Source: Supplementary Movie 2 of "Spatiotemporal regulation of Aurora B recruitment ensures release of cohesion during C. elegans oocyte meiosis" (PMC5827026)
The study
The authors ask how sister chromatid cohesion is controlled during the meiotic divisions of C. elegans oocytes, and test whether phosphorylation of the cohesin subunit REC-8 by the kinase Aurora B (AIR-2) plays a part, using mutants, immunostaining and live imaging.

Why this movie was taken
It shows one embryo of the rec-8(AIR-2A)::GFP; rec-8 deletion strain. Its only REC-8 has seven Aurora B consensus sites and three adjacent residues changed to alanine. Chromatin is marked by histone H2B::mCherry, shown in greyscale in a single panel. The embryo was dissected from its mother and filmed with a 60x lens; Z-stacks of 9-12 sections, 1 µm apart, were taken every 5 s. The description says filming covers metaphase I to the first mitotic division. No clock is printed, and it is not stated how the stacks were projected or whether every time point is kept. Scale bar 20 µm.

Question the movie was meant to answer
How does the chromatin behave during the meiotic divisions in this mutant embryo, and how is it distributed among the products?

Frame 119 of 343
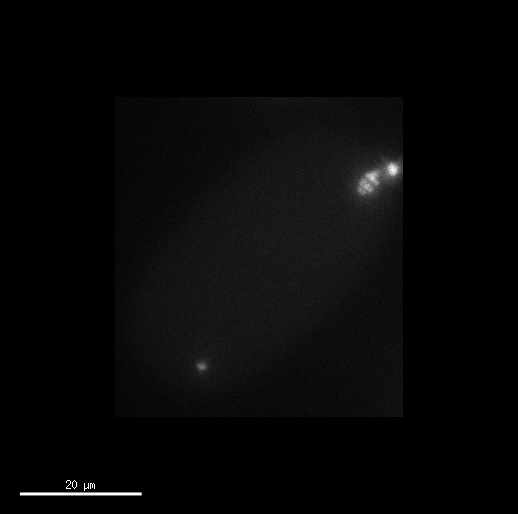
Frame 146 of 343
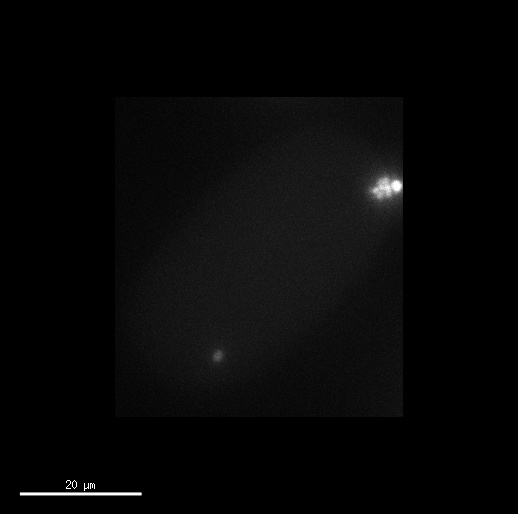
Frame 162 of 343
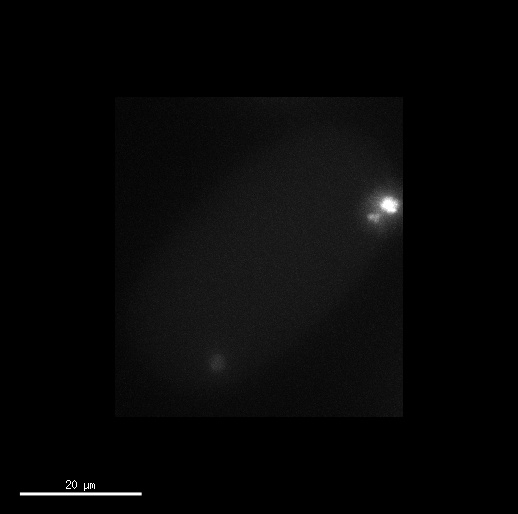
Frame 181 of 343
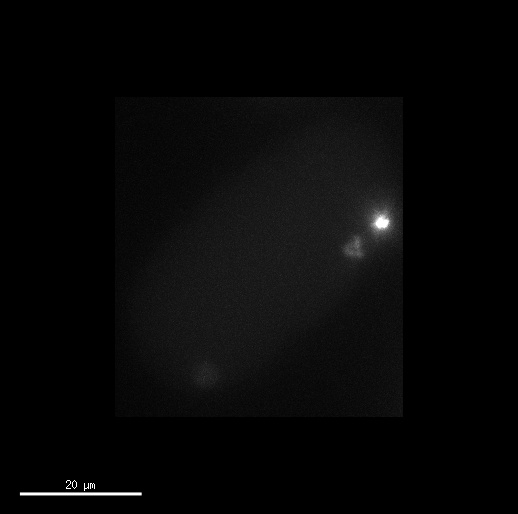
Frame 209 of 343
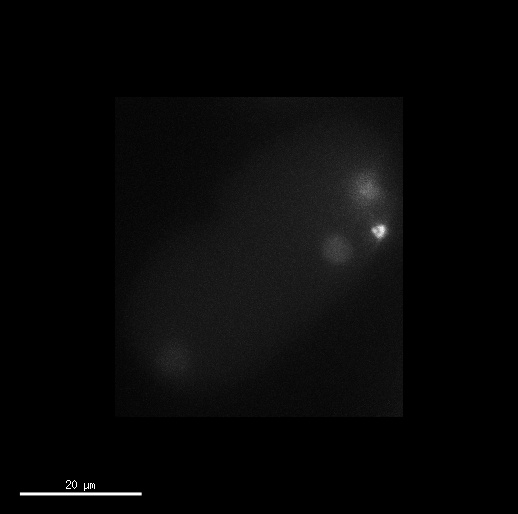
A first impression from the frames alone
Anaphase II split looks unequal, with the embryo's set the smaller. Seen: at 157 three masses lie in line and the innermost is smallest and dimmest as soon as the gap opens. The notes measure a little under half the H2B of the outer set, against about nine tenths in wild type. Inference: some sisters failed to part and left together for the second polar body, or uneven numbers entered from anaphase I. Against a big loss, the maternal group is no dimmer than the sperm group at first prometaphase.

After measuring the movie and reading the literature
Mutant egg keeps the smaller chromosome share
In one worm egg with an altered chromosome glue, the second meiotic split leaves the egg's set looking about one third as bright as the set leaving for the second polar body, as the paper's own movie legend already says in words.

The tests that would settle this could not be run. The file holds only projections, of a kind the Methods do not state, so signal cannot be summed through depth. There is no FISH or karyotype, and maternal chromosomes at the first mitosis cannot be counted. The one substitute, maternal against sperm signal, came out against a shortage in the egg: 0.91 to 1.14 in separated pronuclei and 1.34 to 1.94 at prometaphase. Its own control is poor, since wild-type pronuclei range from 0.85 to 1.88.

What is seen is a visibly unequal second division in 1 of 1 embryo of this genotype. From about frame 152 three masses lie in line, the first polar body, the outgoing set and the egg's set, and the egg's is the smallest and dimmest as soon as a gap shows. In 9 of 9 fitted frames its H2B signal is 0.29 to 0.44 of the outer set, median 0.37; a second method gives 0.24 to 0.32. The same fit in 1 of 1 wild-type embryo gives 0.95 to 1.03 just after separation, drifting to 0.82 later as the egg's set loosens. Spliced frames and saturation do not explain it. The edge of the field cuts the first polar body but neither set compared.

The cause is untested. Before anaphase II the egg's chromatin was large relative to the first polar body, 2.0 to 2.4 against 1.1 to 1.5 in wild type, and chromatin bridged the two after the first division (Fig. 1h). This hints that surplus chromatin carried over from anaphase I left with the second polar body. But that polar body lies at the field edge, the first division's fits show only a mild skew, within the error of the wild-type frames, and total signal drifts between stages in both movies. I therefore give no chromatid numbers, and cannot say whether sisters stayed joined. Overlap in projection remains a real rival.

The finding is not new. The movie's legend says the oocyte pronucleus 'appears to contain less chromatin than the second polar body, suggesting unequal chromosome segregation during anaphase II'. The text reports 'unequal partitioning of chromosomes', and Fig. 1h shows this embryo at this stage. The nearest separate paper opened, PMC4412107, describes outward bias of unpaired chromosomes in meiosis I. What is added here is a ratio and its wild-type control, from one embryo each. Confirmed as an observation, already in the source paper, low interest.

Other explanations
1. Projection or viewing geometry: overlap in z hides chromosomes in the inner set, or the outer set turns face-on. For: unknown projection; inner set is a narrow bar, outer rounder; no maternal deficit later. Against: 9 of 9 frames from gap opening, inner set sharp, wild type equal. 20-25%.
2. PB1 glow inflates the outer set. Against: three masses resolved at 156-160, fit includes neighbour and halo, outer sum equals or exceeds the PB1 sum. 5% as the whole cause.
3. Decondensation dims the egg set. For: wild type also drifts down, to 0.82 by frame 186. Against: mutant is already 0.29-0.39 at 152-156 and does not fall through 160. 3%.
4. Uneven anaphase I followed by random loss. Compatible with the best explanation; cannot be separated without chromosome identity.
5. Maternal brightness is misleading because egg chromatin carries older H2B::mCherry. Controls are too scattered to decide: wild-type pronuclei 0.85-1.88, htp-1(Y8F) 1.60-1.63, rec-8 null prometaphase 1.28-3.07.

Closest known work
PMC5827026 (opened): the source; same embryo, stage and conclusion, in words. Left as new: only a ratio (about 0.37), a wild-type control for it, and the later maternal/sperm comparison. PMC4412107 (opened at passages): univalents lag at anaphase I and go preferentially to the first polar body; similar outward bias, but meiosis I and unpaired chromosomes. PMC10497282 (opened by keyword): no match to anaphase II, unequal or AIR-2A. PMC4174578, PMC9632809, PMC7508374 (abstract listings only, checks, not opened): cohesin roles or segregation defects in worm meiosis.

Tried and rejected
Measurements that went against my reading or failed: maternal/sperm 0.91-1.14 and 1.34-1.94, no deficit. Anaphase I inner/outer mostly 1.07-1.26 in the mutant (1.30 at frame 46), while wild type itself read 1.30-1.38 at frames 44-48 before settling at 0.95-1.02, so the mild mutant skew is within the error of early frames. Wild-type metaphase-II set/PB1 was 1.1-1.5, not 1.0. Total signal is not conserved: from metaphase I to anaphase II it falls in wild type (about 180,000 to 115,000) and rises in the mutant (about 77,000 to 96,000) at the lower threshold, so I dropped chromatid-number estimates, including the 10/10/4 figure in my first draft. rec-8 null pronuclear ratios failed because the sperm pronucleus was missed by the centroid. Wild-type prometaphase groups overlap, so that control could not be made. Chromosome counts at metaphase II and first mitosis were unresolved. The first crop missed the target because of the black border.

